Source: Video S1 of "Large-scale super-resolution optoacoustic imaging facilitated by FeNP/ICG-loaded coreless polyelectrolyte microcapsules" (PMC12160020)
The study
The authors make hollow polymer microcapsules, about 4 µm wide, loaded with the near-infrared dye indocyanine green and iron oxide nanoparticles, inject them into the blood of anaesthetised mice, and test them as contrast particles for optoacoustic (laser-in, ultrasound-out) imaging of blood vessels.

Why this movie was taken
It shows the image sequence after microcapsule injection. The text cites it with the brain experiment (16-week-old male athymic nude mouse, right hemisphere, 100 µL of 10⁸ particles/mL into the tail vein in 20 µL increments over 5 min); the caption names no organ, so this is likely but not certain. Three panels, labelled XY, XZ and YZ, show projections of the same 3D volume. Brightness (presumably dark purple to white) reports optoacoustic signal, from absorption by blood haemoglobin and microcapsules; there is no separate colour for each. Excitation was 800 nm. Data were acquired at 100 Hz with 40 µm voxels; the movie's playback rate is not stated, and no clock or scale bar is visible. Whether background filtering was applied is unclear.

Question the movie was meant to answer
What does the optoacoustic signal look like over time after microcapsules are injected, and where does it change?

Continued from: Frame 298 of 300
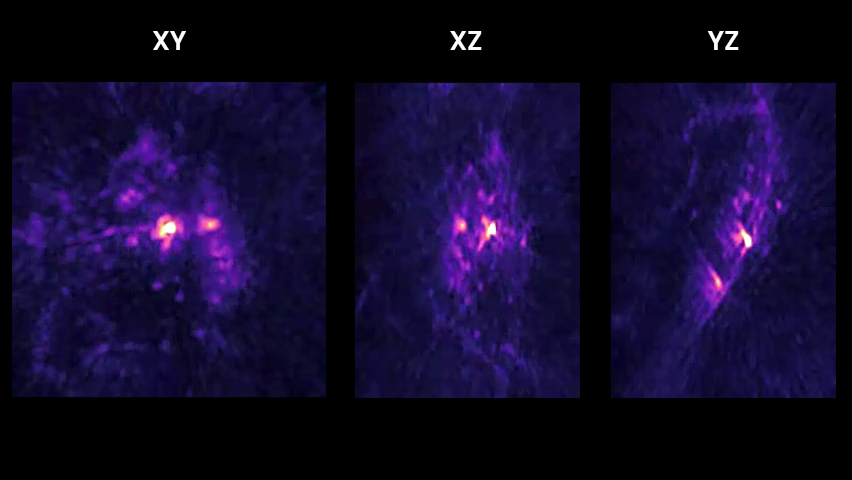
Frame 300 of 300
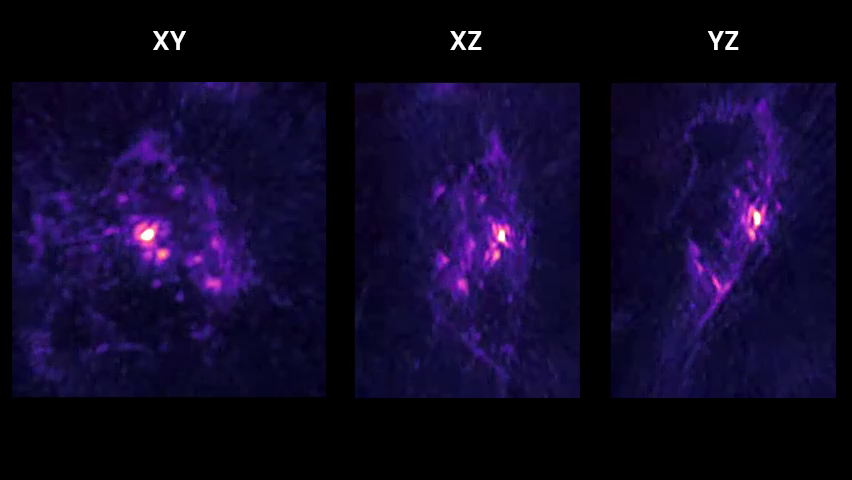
The circulation closes the sequence by carrying two groups of absorbing particles, probably capsules or small clusters, apart from the bend region. The intense focus on the inner arm moves outward in two nearly even steps, with depth shifts in XZ and YZ that follow the curved sheet. A second clump steps down the limb. Two steps alone could reflect overlapping particles, but the pattern repeats the divergence from the bend seen in many earlier groups.

The focus also divides, and one point shifts below the arm. Together with the inward track at frame 242, this fits blood reaching mid-arm from both sides and draining through unoutlined branches. Part of the limb clump may separate too: a dimmer point between limb and arm lies on the sheet's concave side.

The two dim spots below the arm stay nearly in place while the groups move; one is the particle that has been creeping there since it left the inner arm. Delivery is still patchy when the movie ends, so complete clearance of the capsules from the blood cannot be judged.

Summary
The circulation carries haemoglobin-rich blood, which faintly outlines the larger vessels, along with strongly absorbing particles, probably microcapsules or small clusters. For about 20 frames almost nothing moves. A first point steps down the limb at frames 22–25, sparse particles follow from frame 40, and the first strong group crosses the arm at 56–60. Delivery is densest around frames 61–80, then continues in uneven groups, with a near-pause at 214 and sparser traffic for much of 250–295. Most points brighten and clear within a few frames, so particles mainly pass through rather than lodge.

Blood spreads from the bend along at least three routes: down the limb, outward along the inner arm and then below it, and across to the tissue beneath the peaked vessel. The direction is the same early, midway and late, and particles slow as they enter branches too faint to outline. In the outer arm the clearest track runs the other way, toward the bend (frames 238–242). A few fixed spots persist from the start. The steady signal shows no lasting rise, so dye build-up is not evident; in the inner arm it fades gradually after about frame 90.

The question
After injection, the signal looks like discrete bright points and clumps that appear, move, slow, disperse and vanish over a faint vessel background. It changes most at the bend, along the inner arm and limb, and in the unoutlined branches below the arm and near the peaked vessel. Frames 57, 100, 176, 242 and 300 show this against frame 1; frames 40–44, 163–169, 191–197 and 279–290 show movement best.

The movie answers where and how the signal changes clearly, but its cause only partly. In closely related work on the same hemisphere, individual microcapsules were visible without background filtering (PMC13087747), which supports the reading of the points as capsules. The quiet opening serves as a baseline within the movie, but injection time is not marked, there is no uninjected control or separate capsule signal, and no clock to give arrival time or speed. Crowding prevents many individual tracks, and the organ is unconfirmed.

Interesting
First, particles reach mid-arm from both sides and drain below it. The outward flow in the inner arm is secure; the opposing outer stream rests on few tracks. In the mouse cortex, surface arteries fed by the middle and anterior cerebral arteries are joined by collaterals across a watershed line (PMC10621965), and this could be such a meeting, or merely overlapping vessels. Faster imaging with sparser capsules, alongside two-photon angiography, could test it.

Second, the inner arm's steady outline falls to about a quarter of its early contrast while the limb, outer arm and peaked vessel change by less than about 15%, and particles still pass through it. I am confident of the fade, not its cause: less blood signal in that vessel, or a reconstruction or lighting effect. A longer baseline and a vehicle injection would help.

Third, one particle creeps in XY while moving off the sheet onto its concave side (frames 249–252). If that side is brain, it may be entering a penetrating arteriole, a guess about vessel type that co-registered anatomy could test. The patchy arrival also needs an explanation, such as stepwise injection, clustering or uneven mixing; comparing slow infusion with stepped injections would separate these.

